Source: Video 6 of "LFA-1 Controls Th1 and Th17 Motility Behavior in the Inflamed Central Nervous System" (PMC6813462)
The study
The authors inject labelled Th1 or Th17 cells specific for the myelin peptide MOG35-55 into C57BL/6 mice with experimental autoimmune encephalomyelitis (EAE). About 48 h later they image the subarachnoid space of the exposed lumbar spinal cord in the living, anaesthetised mouse, and test what the integrin LFA-1 does there.

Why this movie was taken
It is the 'after' half of a before/after pair (Movie 5 is before). It shows Th17 cells at the disease peak (clinical score 4), after a blocking anti-LFA-1 antibody was applied locally to the exposed cord; the methods give 30-60 min of incubation before re-imaging. Blue: transferred Th17 cells (blue dye, probably CMAC). Red: blood vessels, filled with intravenous Qdot 655. White lines: cell tracks. Yellow ring: drawn by the authors to mark a place for judging vessel permeability to the red tracer. Single panel, 3D rendering of a z-stack in a gridded box; printed clock runs from 0 to about 30 min. Scale bar 50 µm.

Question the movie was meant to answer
How do Th17 cells near and away from vessels behave when LFA-1 is blocked?

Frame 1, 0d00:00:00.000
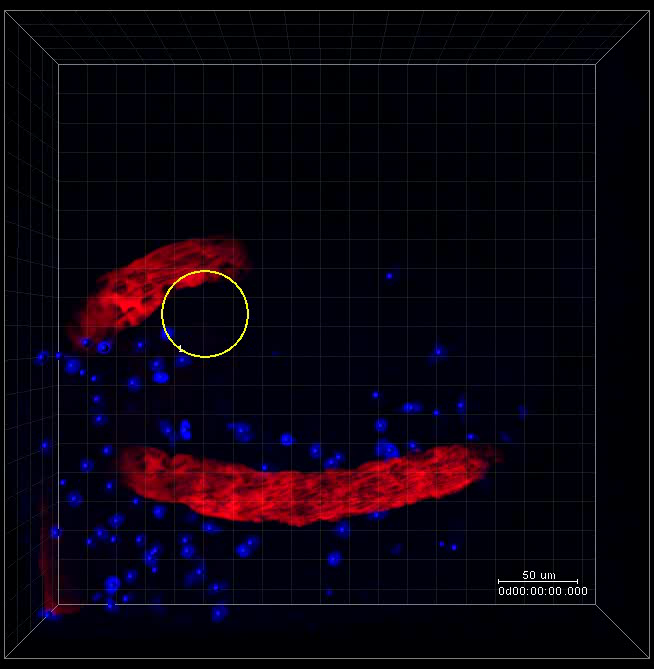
Th17 cells specific for myelin have already left the blood and populate the subarachnoid space around leptomeningeal vessels at the peak of EAE. Normally such cells arrest on inflamed endothelium, crawl, cross it, and then patrol the outer vessel surface and meninges, where phagocytes can present myelin antigen to them. LFA-1 supports several of these steps by binding ICAM-1 on endothelium and antigen-presenting cells, while VLA-4 and chemokine receptors can share the work. With LFA-1 blocked by antibody applied to the cord, the movie asks whether the cells still move, and whether being close to a vessel matters.

Dozens of Th17 cells lie outside the two vessel segments, densest around and between them on one side and sparse elsewhere, so infiltration is well established. Some touch or overlap a vessel, although the projection cannot prove contact. Most look compact and rounded, which would fit weak adhesion, but one frame cannot show motility or attribute shape to the antibody. The vessels, roughly 30 µm wide and probably venules, are perfused: Qdots fill them, and the dark flecks and streaks inside are probably unlabelled blood cells. The tracer stays within the lumen, with no obvious leak in the ringed perivascular area, so the barrier appears to hold these particles at the start.

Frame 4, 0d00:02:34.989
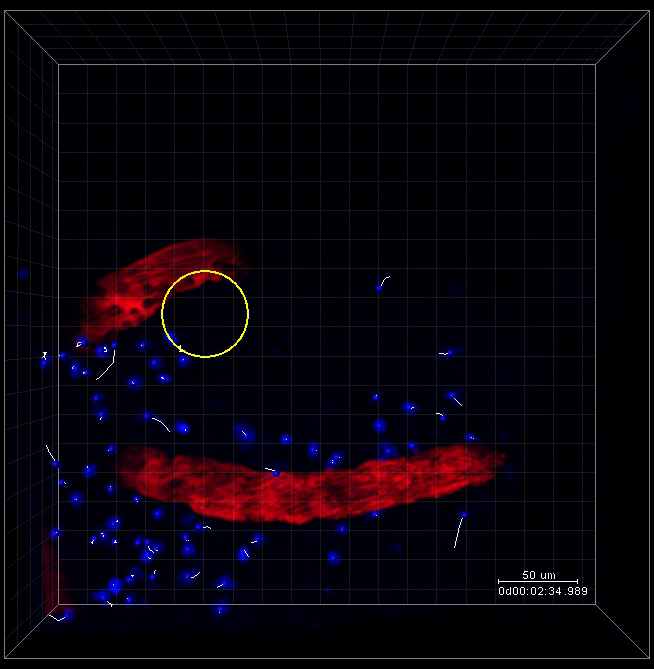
Th17 cells can still migrate with LFA-1 antibody present, but most barely move from their starting sites. Over about 2.6 min, the majority stay within roughly a cell diameter, consistent with weak traction or with stops at antigen-presenting cells. A minority travel farther: one covers about 25 µm to the edge of the shorter vessel, and another moves about 17 µm through the space between vessels. These runs are probably driven by actin flow, with traction from other integrins: in this same space, Th17 crawling at the disease peak slows when α4 integrins, notably α4β7, are blocked (PMC10151683). A third cell shifts about 8 µm along the long vessel's border. Movement therefore occurs both near and away from vessels; whether blockade slowed it requires the "before" movie.

The ringed area remains dark, so there is still no visible tracer leak. In the shorter vessel, some rounded voids hold nearly the same positions between time points, too long for freely flowing blood cells; they are probably unlabelled leukocytes adhering to the endothelium, refining my earlier reading.

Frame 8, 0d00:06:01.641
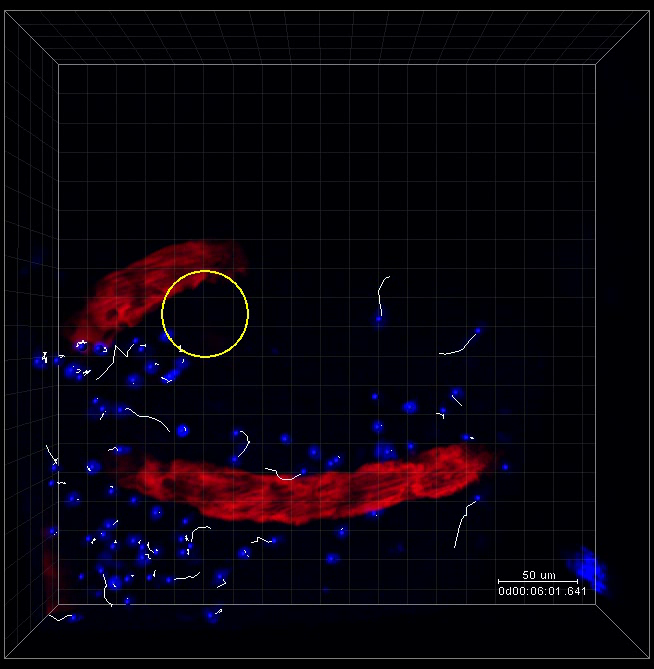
The Th17 population stays split: a motile minority keeps travelling over these 3.4 min, while most cells only jitter around fixed sites. In the sparse area away from vessels, two cells each advance about 20 µm, roughly 6 µm/min, so motility continues under antibody exposure without an obvious nearby vessel. That probably reflects actin-driven crawling with traction from other integrins, although incomplete blockade could also explain it.

Beside the long vessel, the border cell creeps at about 4-5 µm/min, then covers roughly 9 µm in the last 50 s while still hugging the vessel's edge. Another cell travels about 20 µm through the space between vessels and comes up against the same wall. At the shorter vessel, the earlier arrival zigzags beside the wall, whereas the cell crossing between vessels slows to a near stop. Such pauses could be local adhesion or antigen scanning.

The ring shows no clear leak. Fewer distinct voids are visible in the shorter vessel, so some presumed adherent leukocytes may have moved on, though a focus shift could contribute.

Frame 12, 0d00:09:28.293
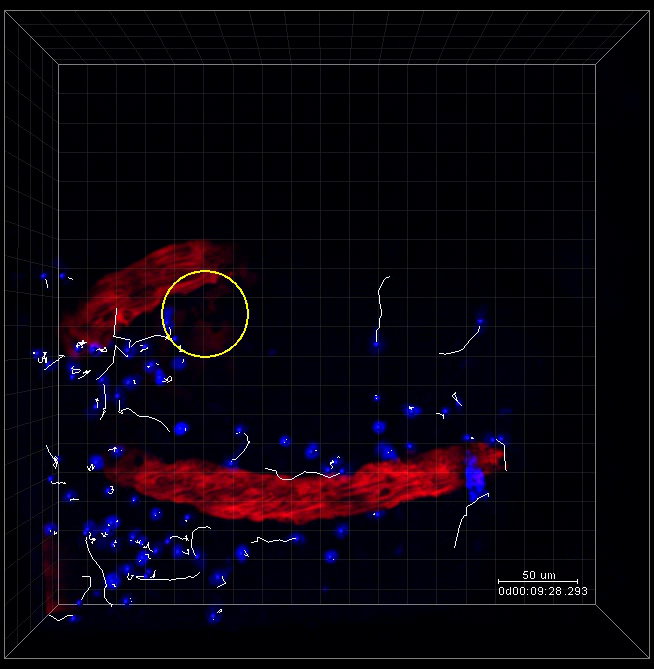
The barrier near the shorter vessel probably begins to leak: patchy Qdot signal appears abruptly inside the ring at about 8.6 min, roughly five times its level 52 s earlier, and is still there at 9.5 min. T cells resting around the ring keep their place and brightness, so a depth shift is an unlikely cause. Leakage through inflamed endothelium fits best, with some uptake by perivascular phagocytes possible. The movie cannot tie it to LFA-1 blockade.

One labelled cell shows up over the shorter vessel at about 6.9 min; at the next time point a cell is at the wall some 20 µm away, and then clearly outside it. This could be a Th17 cell leaving the blood, or one crawling over the vessel; the projection cannot tell, and two different cells are possible.

The long vessel's border cell advances about 24 µm along the edge (roughly 7 µm/min), perhaps guided by other integrins or perivascular matrix. Another rounds that vessel's end. Away from vessels, one cell continues at about 5 µm/min while its former fast neighbour nearly stalls; most others jitter in place.

A large labelled mass sweeps about 70 µm in 52 s and lodges over the long vessel: too big and fast for a crawling T cell, so probably a drifting clump.

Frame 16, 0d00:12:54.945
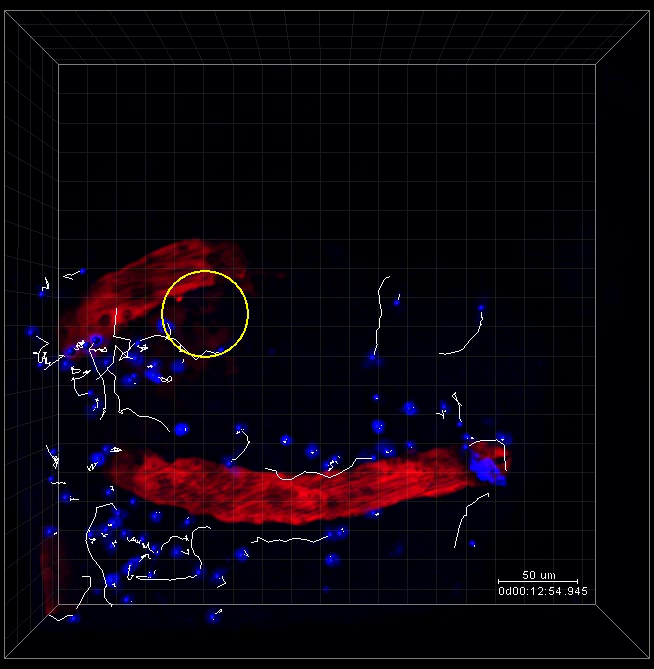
The longest Th17 runs in this interval are beside vessels, so LFA-1 blockade has not stopped travel along or away from the wall, although most cells near vessels, like those elsewhere, only jitter. The long vessel's border cell advances another 20 µm or so along the edge, still about 6 µm/min, and a cell on the opposite side runs roughly parallel at similar speed. Steady guidance with LFA-1 presumably blocked probably reflects α4 integrins, which support Th17 crawling in this space (PMC10151683), or confinement by perivascular matrix. Near the shorter vessel, one cell leaves the wall and travels about 30 µm across the ring's lower part, while the stalled crossing cell resumes toward that vessel, so its stop was a pause. Away from vessels, the two tracked runners slow to 2-3 µm/min.

Qdot signal persists in the ring, with a bright spot by the wall, and faint patches now extend beyond the ring into the space between the vessels. Persistence and spread favour leakage, with phagocyte uptake possible. The large mass only shifts locally, consistent with a lodged clump.

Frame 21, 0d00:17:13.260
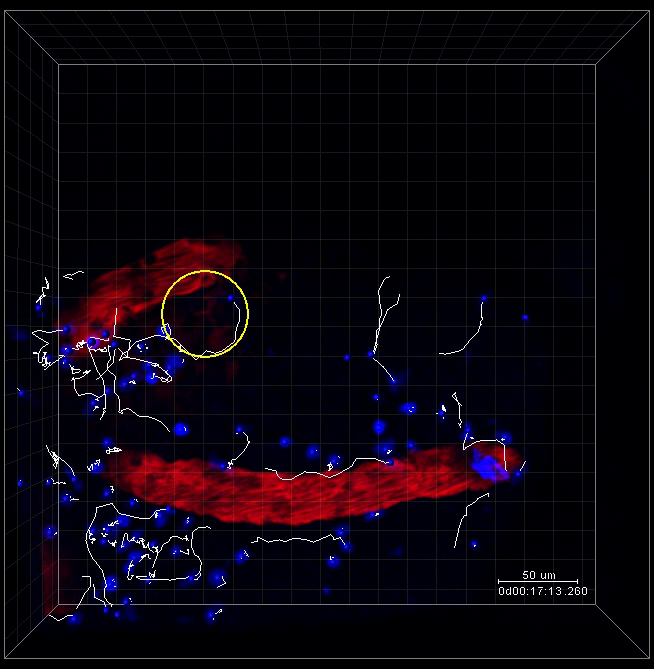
Blocking LFA-1 has not locked Th17 cells into fixed fast or slow groups, as individual cells keep switching between running and pausing. The cell that left the shorter vessel curves along the far side of the ring and heads back toward that vessel's end, covering about 35 µm at roughly 8 µm/min. On the crowded side, another runs about 30 µm to the long vessel's margin. The long vessel's border cell, meanwhile, slows to 2-3 µm/min and nearly stalls, perhaps through contact with a nearby cell or an antigen-presenting cell.

Away from vessels, a second cell moves about 35 µm onto its neighbour's earlier path, then pauses where the first had slowed, while the first moves on about 20 µm. This probably reflects a shared matrix strand or local chemokine, and shows brisk travel without a visible vessel. Most others only jitter.

Qdot patches persist in the ring at a steady, low level, and those below it brighten for a few minutes and then fade back; the wall-side bright spot is gone. The tracer that escaped is being held or slowly exchanged rather than steadily accumulating, perhaps among tissue cells or inside phagocytes.

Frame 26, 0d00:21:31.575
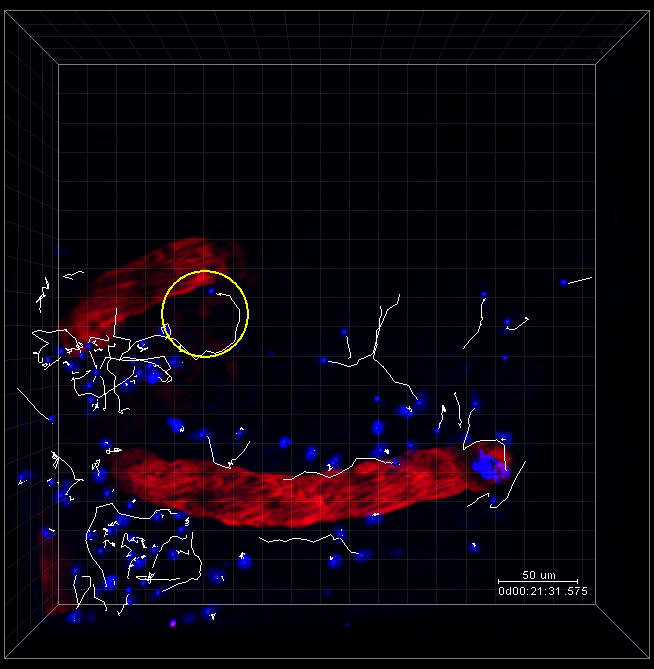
Th17 cells near vessels still make and break contact with LFA-1 antibody present. A cell that has rested against the long vessel's wall since about 7 min, creeping only slightly, abruptly leaves in the last 1.7 min and covers nearly 20 µm. Staying about 13 min and then going suggests a reversible stop, perhaps adhesion through α4 integrins or antigen scanning. The cell in the ring slows to about 3 µm/min as it nears the shorter vessel, the long vessel's border cell remains nearly stalled, and another travels around that vessel's end.

Away from vessels, the paused follower resumes at about 7 µm/min, while the cell it had followed moves roughly 20 µm the opposite way and then stops, so pausing does not require a visible vessel. A third cell that surfaced beside them heads off in yet another direction. This weakens my idea of a shared strand or local chemokine guiding them. Most others still jitter.

Qdot patches in the ring dim slightly without spreading, so no new leakage is evident in these minutes.

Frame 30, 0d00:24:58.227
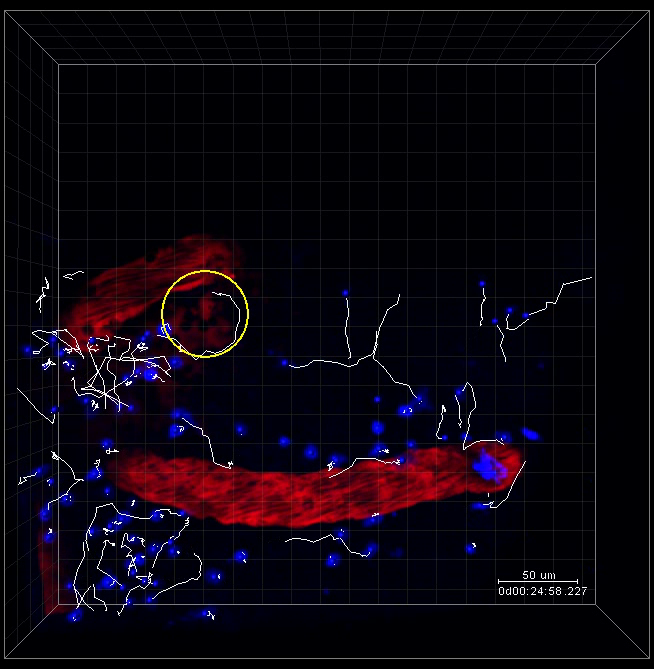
Th17 cells away from vessels are still migrating briskly despite LFA-1 antibody. The follower and the third cell that had surfaced beside it each cover about 25 µm, roughly 7 µm/min, on fairly straight, diverging paths, while the former leader stays put. Farther out, a cell runs about 30 µm, fast then slow then fast, and another moves about 24 µm, bringing both within about 10 µm of a slower third. They may be drawn to a shared antigen-presenting cell or chemokine source, but chance is possible.

Near the long vessel, the departing cell pauses for about 1.7 min, then moves roughly 16 µm to a stationary neighbour; the border cell stays nearly stalled.

The barrier beside the shorter vessel appears to leak in a second burst: Qdot signal in the ring more than triples within 52 s and stays high. It outlines round, cell-sized dark gaps, as expected if tracer flows between unlabelled cells that exclude it. Resting T cells nearby do not change position or brightness, which argues against a depth shift. The T cell in the ring, last seen at the vessel's edge, vanishes in the same interval; it may have left the imaged depth or slipped behind the vessel.

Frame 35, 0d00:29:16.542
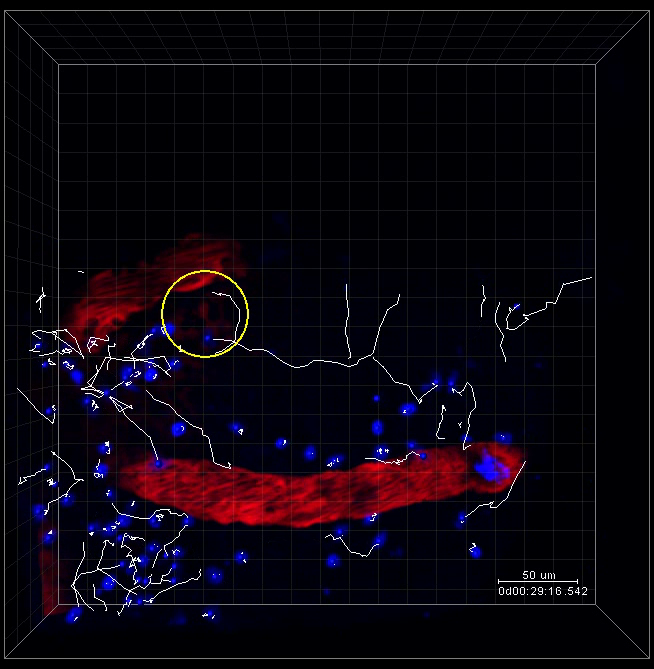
Th17 cells remain capable of fast, directed runs late in the recording, with LFA-1 antibody present. The former follower crosses about 50 µm of open space into the ring, slowing midway, then reaching roughly 14 µm/min. That is amoeboid pace; it shows that fast crawling here does not strictly need LFA-1, if the block is complete, but does not exclude traction from other integrins.

Cells exchange between vessel and open space in both directions: one runs about 35 µm from the crowded area to the long vessel's end, then nearly stops, while another moves about 30 µm away from that vessel and halts in the crowd. The arrest could be adhesion through α4 integrins or antigen scanning. The border cell resumes slowly, and its mobile neighbour breaks contact. Most others still jitter.

Of the three cells that met farther out, only one remains visible. The others probably left the imaged depth, so a lasting shared stop is unsupported.

Qdot signal in the ring falls to about half but stays well above its starting darkness. The second burst was therefore transient, with tracer probably diluting, draining or being taken up, rather than the leak being absent.

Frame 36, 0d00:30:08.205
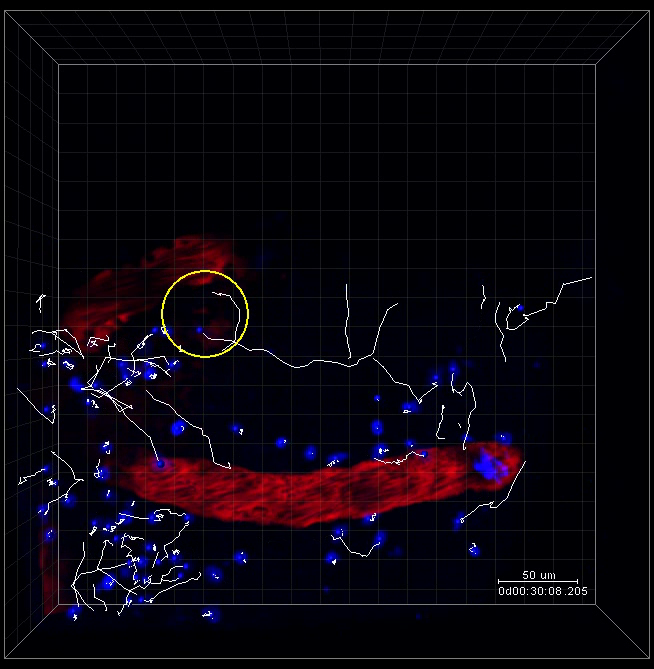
Th17 cells are still switching between crawling and stopping in the final minute under anti-LFA-1. The runner inside the ring turns toward the shorter vessel and slows from about 14 to 9 µm/min, covering some 8 µm. On the open side of the long vessel, another moves about 9 µm farther from the wall. Both probably rely on actin-driven movement with traction from integrins other than LFA-1, though incomplete blockade remains possible.

The cell that reached the long vessel's end stays put, as does the border cell, so its resumption was brief. Such stops could be adhesion through α4 integrins or antigen scanning. In the crowd beside the shorter vessel, two cells close from about 20 to 12 µm apart, too briefly to establish attraction. Most others only jitter.

Qdot patches in the ring stay faint and rearrange slightly, above their starting level, while the shorter vessel itself dims further. Tracer loss, falling flow or a local tilt could dim it, so vessel brightness alone does not measure the leak. Motility persists near and away from vessels to the end, but as the activity of a minority.

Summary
Myelin-specific Th17 cells outside the blood populate the subarachnoid space, where they crawl, pause and probably sample antigen around perfused leptomeningeal vessels. With anti-LFA-1 applied, some remained motile for all 30 min, but most only jittered around fixed sites while a minority ran at roughly 5-8 µm/min. One cell followed the long vessel's border for about 80 µm between 0 and 17 min, then largely stalled. Another rested against that vessel for about 13 min and then left (7-21 min). A third left the shorter vessel and curved through the ring (about 10-22 min). Away from vessels, cells met and diverged (13-25 min), and one then crossed open space into the ring, briefly reaching 14 µm/min near 29 min. Qdots appeared abruptly in the ring at about 8.6 min, spread faintly beyond it, surged again at about 22.4 min and then partly faded. Resting T cells there did not shift or dim at either onset, so perivascular leakage is the likeliest reading.

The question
Largely answered for this field pair. After LFA-1 antibody, cells near and away from vessels behave alike in kind: both groups include jittering cells, runners, and cells that pause and resume. Motility is much reduced overall: typical displacement in 4.3 min was about 3.6 µm, against about 8 µm in the "before" recording, and about one cell in five, rather than nearly half, typically moved more than 10 µm. The drop appears both within 10 µm of a vessel (about 7 to 2 µm, fewer than 25 cells each) and farther away (about 8.5 to 4 µm). So LFA-1 probably supports Th17 crawling in both places but is not strictly needed, if the block was complete. Remaining movement probably draws on α4 integrins: blocking them, or α4β7, slows Th17 cells in this space (PMC10151683). Limits: one pair, a shifted field with a different distribution of cells, projected distances and no isotype control, so elapsed time or tissue change could contribute.

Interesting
1. Tracer escapes in two bursts beside the shorter vessel, outlining cell-sized gaps. The signal is clear; leakage is likely. The "before" recording shows no such patches, but untreated fields from the study (Movies 1 and 2) also gain perivascular tracer, so disease or long imaging may be the cause rather than the antibody. Isotype control and labelled phagocytes would test this.

2. A labelled cell appears over the shorter vessel at about 6.9 min and a cell is outside its wall by about 8.6 min. This could be exit from the blood despite anti-LFA-1 on the cord, a cell crawling over the vessel, or two different cells; confidence is low. Faster optical sections with labelled basement membrane would tell.

3. Many cells hold the same sites for 30 min while neighbours run. They may lack traction without LFA-1, be engaged with antigen-presenting cells, or be damaged. The split is clear; the cause is a guess. Adding anti-α4β7, a calcium or NFAT reporter, MHC II blockade and a viability dye would separate these.

